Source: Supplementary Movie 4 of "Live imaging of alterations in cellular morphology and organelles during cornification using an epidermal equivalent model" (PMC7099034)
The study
The authors grow a layered human epidermis in culture from normal human epidermal keratinocytes, label it with fluorescent dyes and film it in 3D by two-photon microscopy. They follow granular cells, the uppermost living layer, as they turn into corneocytes, the thin dead cells of the surface layer (cornification).

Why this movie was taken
It is part of the basic description of nuclei in untreated models. The signal is Hoechst 33258, a DNA dye, shown in pseudocolour by intensity (dark blue low, through green to yellow high); colours do not mark different dyes or cell types. Single panel, viewed from above. The matching figure uses maximum intensity projections of 20 optical sections (12 µm deep), so nuclei at different depths appear together. Frames are 3 min apart; the printed clock runs from 0 to 306 min. Scale bar probably 20 µm, as in the matching figure.

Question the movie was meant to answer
How do the Hoechst signal and the appearance of individual nuclei in the upper epidermis behave over several hours, and do nuclei differ from one another?

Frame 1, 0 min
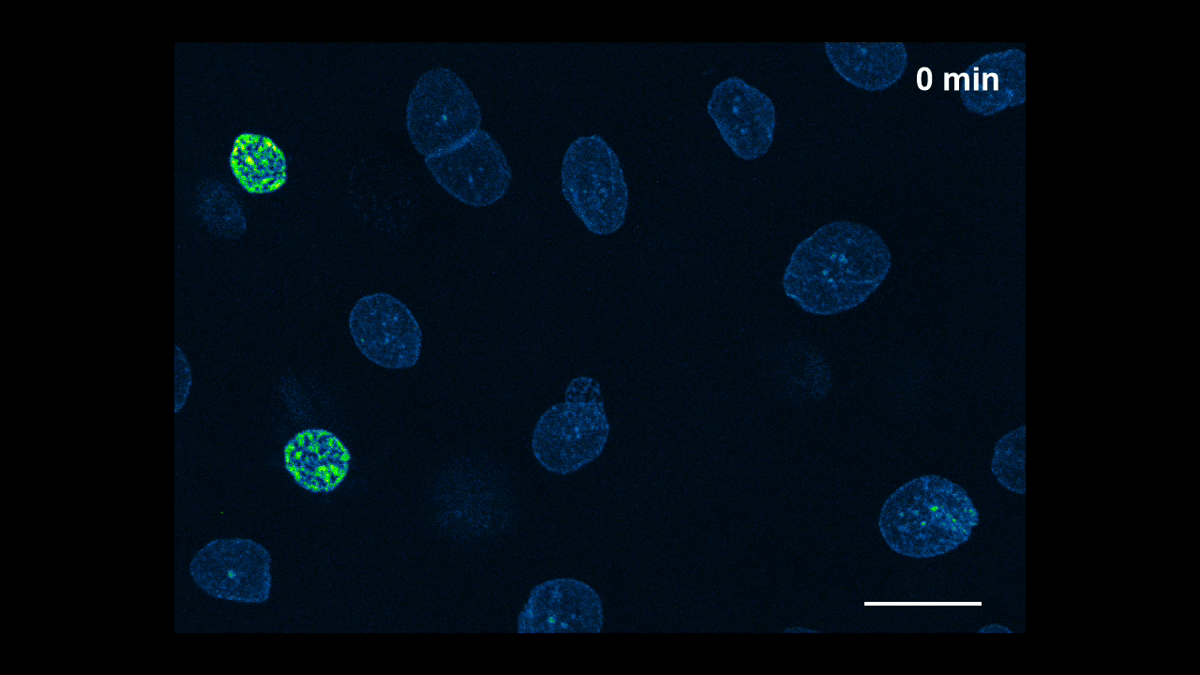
Human keratinocytes have built a layered epidermis here, and the film looks down through its upper part. In such tissue, cells divide at the base, move upward and flatten into granular cells. These then cornify: they crosslink a protein envelope, lose their organelles, degrade their DNA and become corneocytes. Hoechst binds the minor groove of AT-rich DNA, so its signal reports how much dye reaches the DNA and how tightly that DNA is packed. The cytoplasm and cell borders are unlabelled. The film asks whether nuclei hold a steady state for hours or change, each on its own schedule.

At the start the cells are already in different states. Most have large, smooth oval nuclei, roughly 12–19 µm long, with weak, fairly even Hoechst signal and a few brighter foci, probably compact heterochromatin. Two cells instead have smaller nuclei, about 11 µm across, with intense signal in coarse clumps, which suggests condensed chromatin, greater dye entry, or both. They could be cornifying or dying by another route; one frame cannot tell. Another nucleus, with several bright foci, may be intermediate. Two cells may be further along. A dim body about 6 µm wide overlaps one large nucleus and has the netlike strands and dark gaps of the clumped nuclei, so it is probably a nuclear remnant at another depth, though a micronucleus is possible. Next to two touching nuclei, which may share a cell or overlap in depth, an oval patch of very faint dots looks like a nucleus with little DNA left.

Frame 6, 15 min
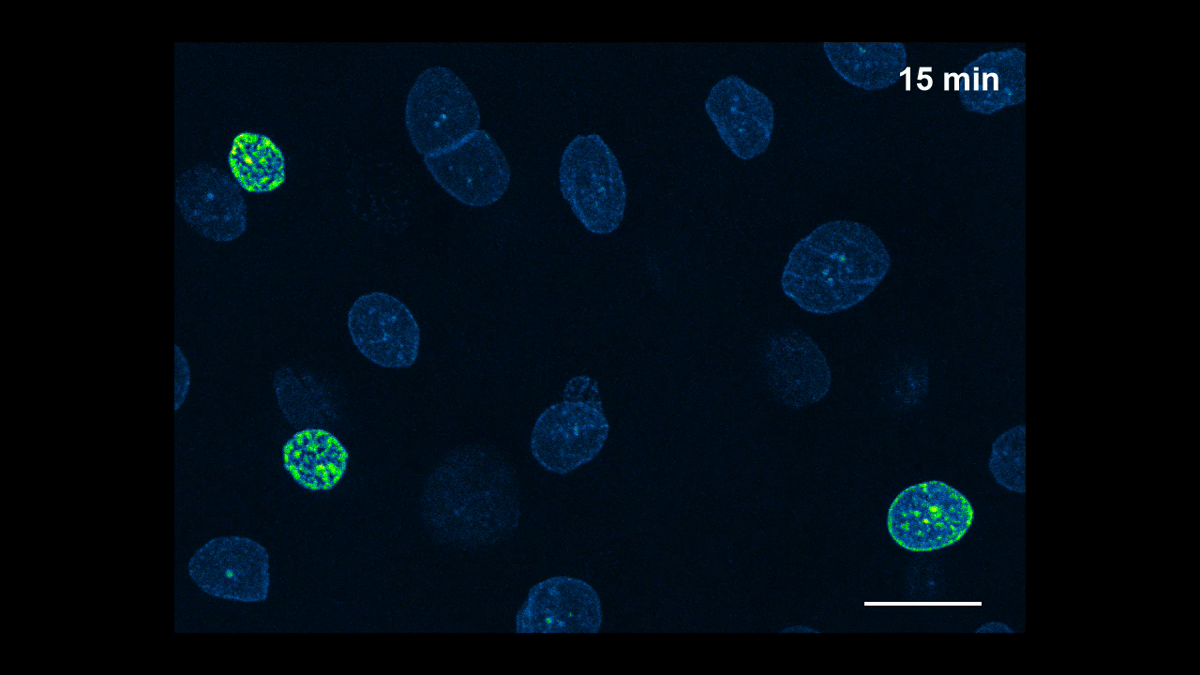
The keratinocyte whose nucleus looked intermediate is now visibly in transition, which supports that earlier reading. Its nucleus first shrinks, from about 6 min, and its creased edge smooths out, going from about 17 to 15.5 µm long. Hoechst signal then climbs sharply after about 9 min, in scattered foci and a rim along the nuclear envelope. Chromatin is probably compacting at heterochromatin foci and against the lamina. The projected area falls by only about a fifth while mean signal more than doubles, so shrinkage alone may not explain the rise; dye probably also reaches the DNA more easily, perhaps through a leakier membrane or failing dye export. In rat keratinocytes a rapid nuclear volume loss also comes first and DNA breakdown follows (PMC8184862). This may be early cornification, but DNA signal alone cannot exclude another death.

The two already bright nuclei keep their size and clumped pattern, so the bright state outlasts the switch into it. Most other nuclei hold steady, arguing against a field-wide staining change. Several faint nuclei become clearer, probably by entering the imaged depth.

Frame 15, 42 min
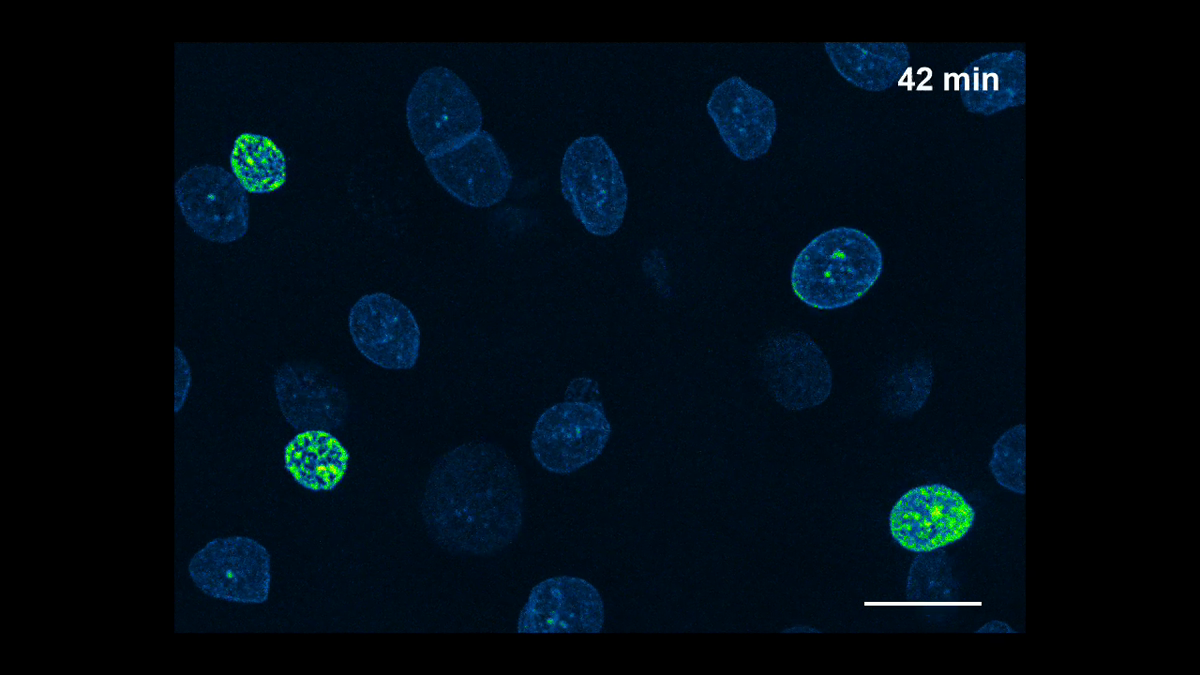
A second keratinocyte now starts the same transition, so it looks like a repeatable sequence that each cell enters on its own schedule. The large creased nucleus holds its size until 33 min and draws in from 36 min; by 42 min its projected area has fallen by roughly a fifth, its creases are gone, and its foci and envelope rim are brighter. Simple deflation should deepen the folds, so the nucleus is probably also rounding up, perhaps as the cytoskeleton stops flattening it. This top view cannot show that, but side views in two companion films of the study show nuclei growing taller as they narrow and form the bright rim.

The first cell moves on quickly: between 15 and 18 min its crisp rim gives way to coarse signal through the interior, stronger on one side, and this then largely persists. In the companion side views the hollow, rimmed nucleus collapses into a thin plate at this step, so the rim here probably vanishes partly because its upper and lower chromatin layers come together. Its projected area barely changes, so brightening is not tied to continued lateral shrinkage. It remains larger than the two clumped nuclei. Of these, the one nearer the touching pair has begun to fade slowly, by a sixth or so since the start, while the other brightens slightly.

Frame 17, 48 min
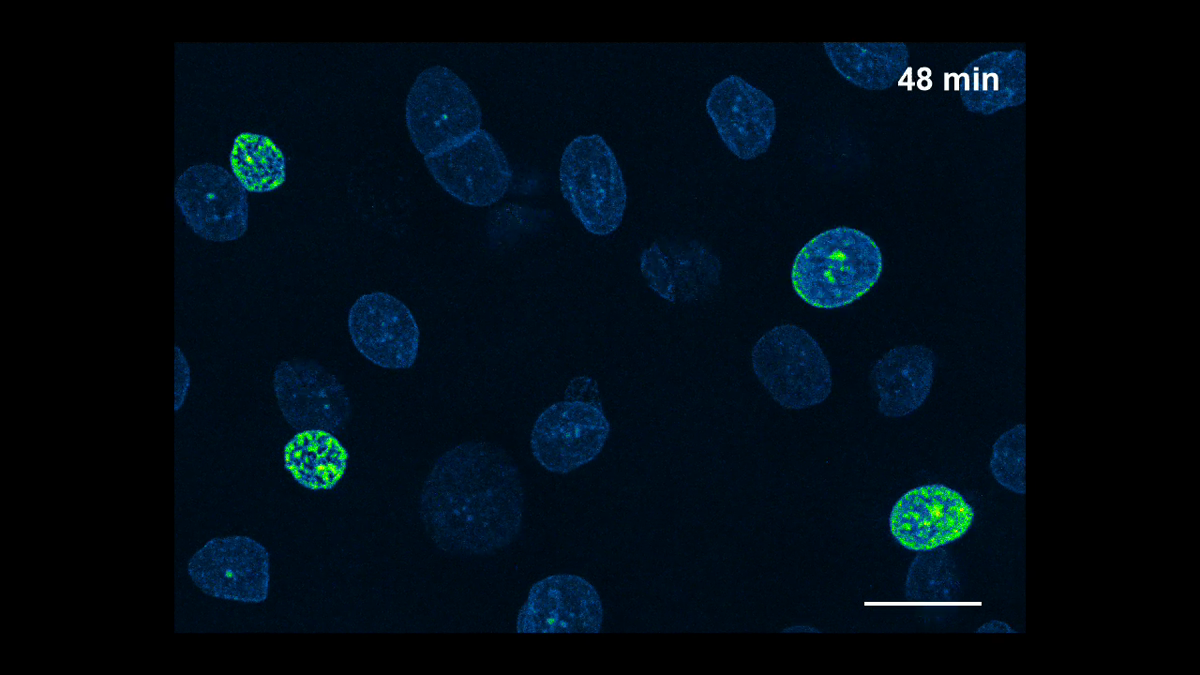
The second keratinocyte's nucleus is now brightening without shrinking further, as the first one did, which supports a sequence in which a quick loss of projected area comes first and most of the Hoechst rise follows. Its outline stays smooth and about 17 by 13.5 µm throughout, while its central foci enlarge and the patchy rim along the envelope strengthens at both 45 and 48 min. Chromatin is probably still compacting at heterochromatin and against the lamina, with more dye reaching the DNA. The rim is intact, so this nucleus has not yet made the first cell's switch to coarse signal through the interior.

The first cell and the two clumped nuclei hold their patterns, so the bright state is stable on this timescale. Several faint nuclei, two near the second cell and others elsewhere, gain missing parts of their outlines without foci or a rim brightening strongly; they are probably moving into the imaged depth rather than starting the transition.

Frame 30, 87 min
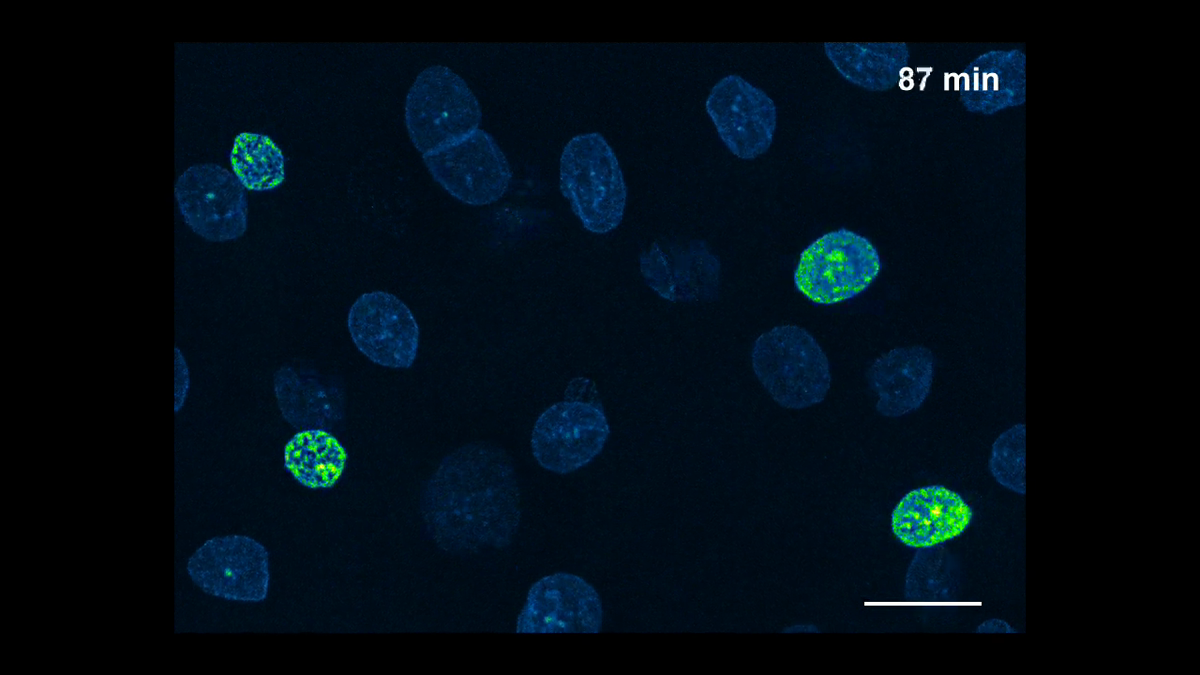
The second keratinocyte now makes the same switch the first one did, so the two cells share an order of events: loss of projected area, a bright rim and foci, then coarse signal through the interior. At 51 min its crisp envelope rim breaks up, and by 54 min Hoechst-bright patches fill much of one side, about 15 min after the nucleus began to draw in. The pattern then changes little for half an hour. As companion side views suggest, the nucleus is probably flattening into a thin plate here, while more dye binds; chromatin may also be leaving the lamina, which a top view cannot separate. The brighter side points in different directions in the two cells and persists, so it more likely reflects uneven chromatin packing or a tilted nucleus than a brief wave of dye entry.

A slow phase follows: both nuclei lose roughly 15% of their projected area by 87 min, perhaps by gradual water loss or compaction. Both are still larger than the two clumped nuclei, which differ from each other. The one nearer the touching pair keeps fading and has lost about a third of its signal since the start, while the other stays at its brightest. The dim netlike body overlapping a large nucleus has also lost about half its signal, with its host unchanged. Weakly stained nuclei hold steady, so field-wide bleaching is unlikely, and slow DNA loss in some cells is possible. No third cell starts the transition; the faint, ragged-edged nuclei waver at the limit of the imaged depth.

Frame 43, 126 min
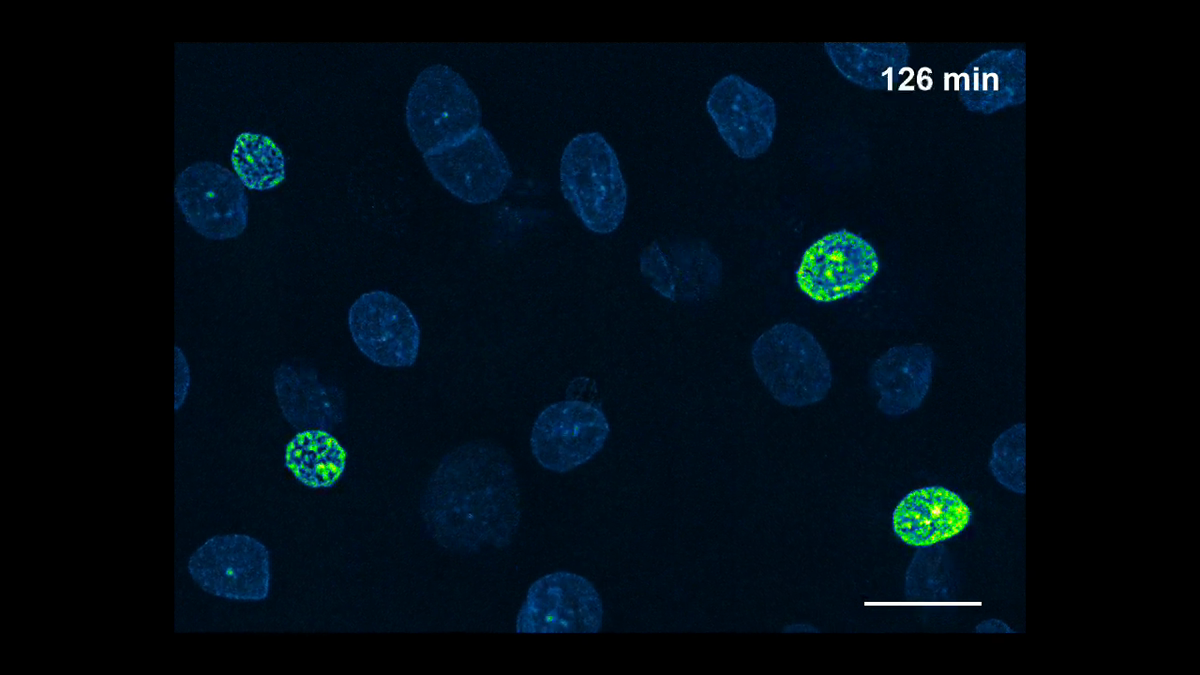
The second keratinocyte is now resolving its chromatin into separate clumps, moving towards the texture of the two nuclei that were clumped from the start. At 87 min one side of its nucleus still had fairly even, weaker Hoechst signal. Over the next 40 min this zone breaks gradually into bright patches, and dark gaps open on the side that brightened first. The first cell's nucleus keeps its overall pattern, with only slightly sharper gaps. Both nuclei also brighten a little, by 10–20%. Chromatin is probably condensing locally and leaving DNA-poor spaces; dye entry alone would more likely brighten the whole nucleus than empty parts of it.

Both nuclei lose a little more projected area, under a tenth, so the slow phase continues. This supports the idea that the small clumped nuclei are a later stage, although neither cell has reached their size. The clumped nucleus nearer the touching pair has now lost almost half its starting signal, its strands still sharp, and the other begins to dim. The netlike body is down to about a third. Since weakly stained nuclei hold their signal and the two transitioning nuclei gain some, bleaching is an unlikely cause; slow DNA degradation is plausible, though a depth shift is not excluded. No third cell starts: the neighbouring weakly stained nuclei stay unchanged, so entry is infrequent and not triggered simply by a transitioning neighbour.

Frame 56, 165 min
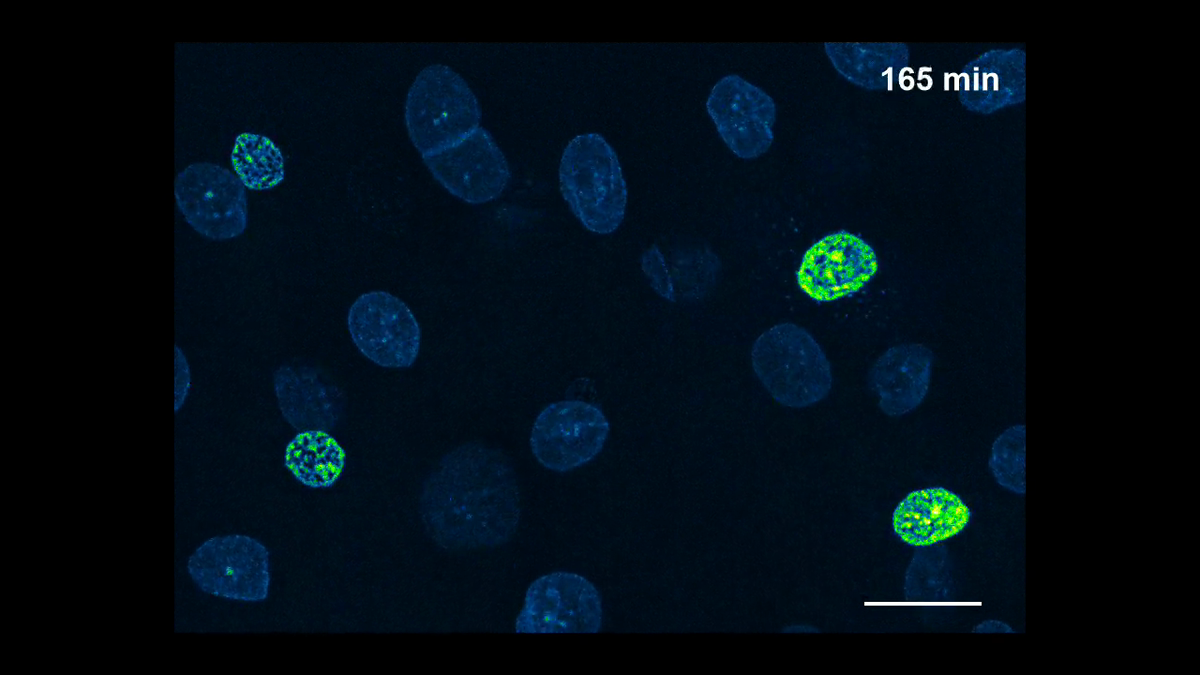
The second keratinocyte now shows Hoechst-positive material outside its nucleus, a feature not described in the earlier notes. A few dots are barely detectable at 126 min. From about 144 min they become more numerous and brighter, and by 165 min they lie on several sides, up to roughly 7 µm from the nuclear edge. They may be mitochondrial DNA newly reached by dye, nuclear DNA fragments, or dye held in vesicles; Hoechst alone cannot separate these. In mouse tongue, cornifying keratinocytes that lack the nuclease Trex2 accumulate DNA fragments in the cytoplasm (PMC5605544), so nuclear DNA can leak at this stage. This nucleus keeps a sharp outline and is still brightening, so it has not released its DNA wholesale. The first cell, although it started earlier, shows no comparable dots, so they are not yet an obligatory step.

Both transitioning nuclei continue to sharpen bright clumps against dark gaps, with only about 5% loss of area, probably slow chromatin condensation. The first cell's signal levels off around 144 min. Both small clumped nuclei now dim, each by about 15% in this interval, with strands still sharply drawn between widening gaps, which favours DNA loss over a shift out of focus. No third cell starts the transition.

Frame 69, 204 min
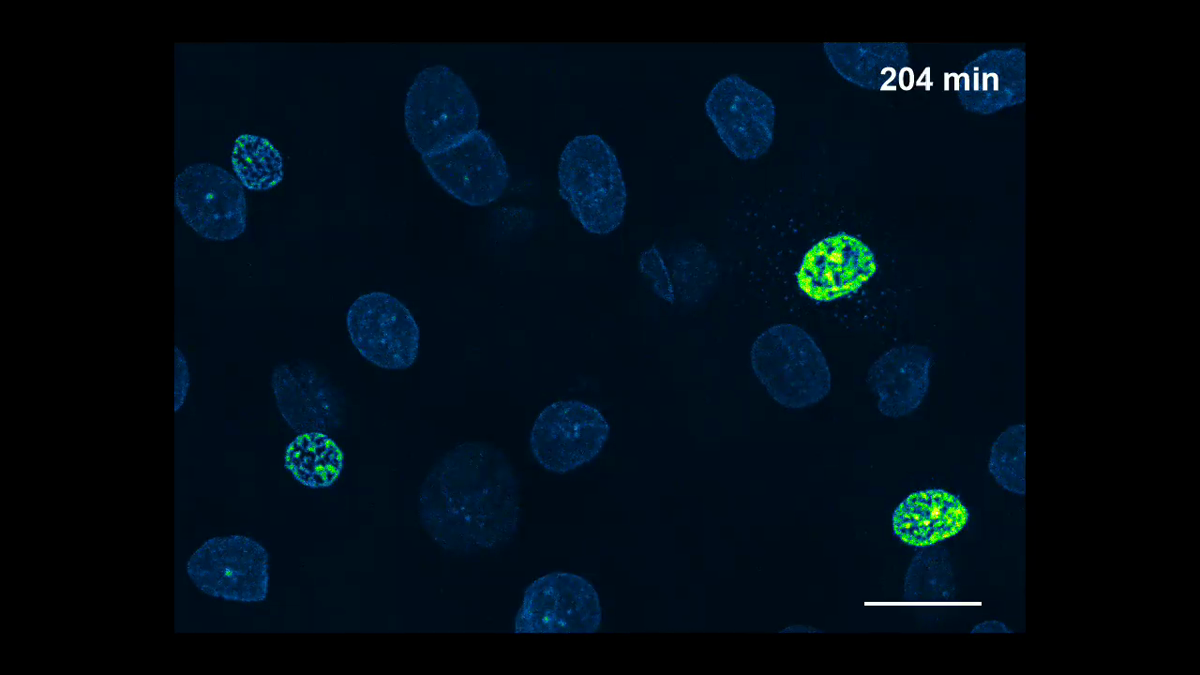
The second keratinocyte is filling more of its cytoplasm with Hoechst-positive dots, while its nucleus keeps a sharp edge and strong, clumped signal. The dots increase gradually, by more than half in number, and by 204 min form a loose halo reaching roughly 10 µm from the nucleus, widest on the side where few were visible at 165 min. Their separate, scattered spacing, without matching nuclear loss, fits mitochondrial DNA becoming stainable or dye held in vesicles somewhat better than leaking nuclear fragments, but none is excluded. The first cell still has no such halo, so the two cells differ here despite similar nuclear changes.

Both small clumped nuclei dim by a further fifth, shrinking by only a few per cent. The first cell's nucleus, after its peak near 144 min, now begins to fade as well, by a little under a tenth, while the second still brightens. Weakly stained neighbours hold steady, so each nucleus follows its own time course and field-wide bleaching does not explain it. Slow DNA degradation inside a persisting nuclear outline is plausible; in mouse epidermis this step needs the nucleases DNase1L2 and DNase2 (PMC5527052). Dye loss or a small depth shift could contribute. The netlike body over a large nucleus has almost gone, with its host unchanged. No third cell starts the transition.

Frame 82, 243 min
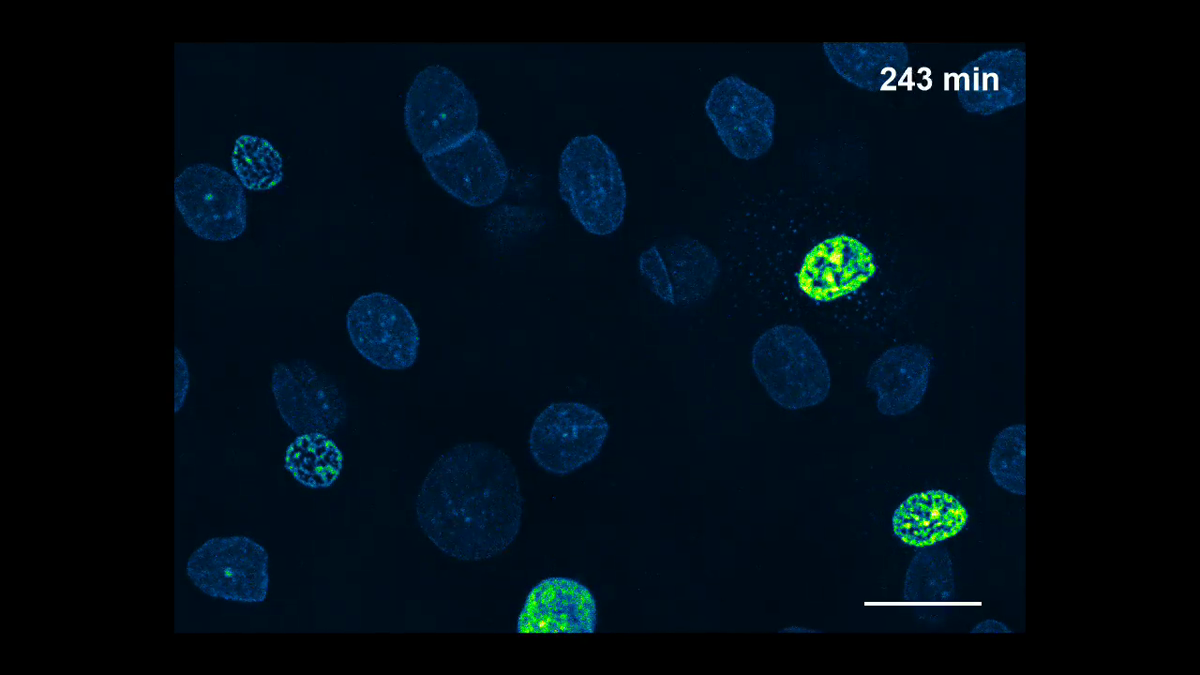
A third keratinocyte, cut by the edge of the field, now enters the transition almost three hours after the second. It repeats the same order: from about 210 min its nuclear edge draws in and then smooths, by 222–234 min the envelope rim and foci brighten strongly, and from 237 min the rim gives way to patchy Hoechst signal through the interior, strongest on one side. The edge retreats by only about 1 µm; because part of the nucleus lies outside the field, its area loss cannot be measured. Chromatin compaction with greater dye access remains the likely cause, probably with flattening at the last step, and a third repeat suggests a stereotyped programme with unsynchronised starts.

Both small clumped nuclei dim further at nearly constant outline, leaving thinner strands between dark gaps. With weakly stained neighbours steady, gradual DNA degradation becomes more plausible. The first two cells now diverge: the first cell's nucleus keeps fading slowly as its gaps widen, while the second still brightens slightly and its halo grows, with well over half again as many dots. The large faint nucleus near the centre gains a complete outline, probably as it enters the imaged depth.

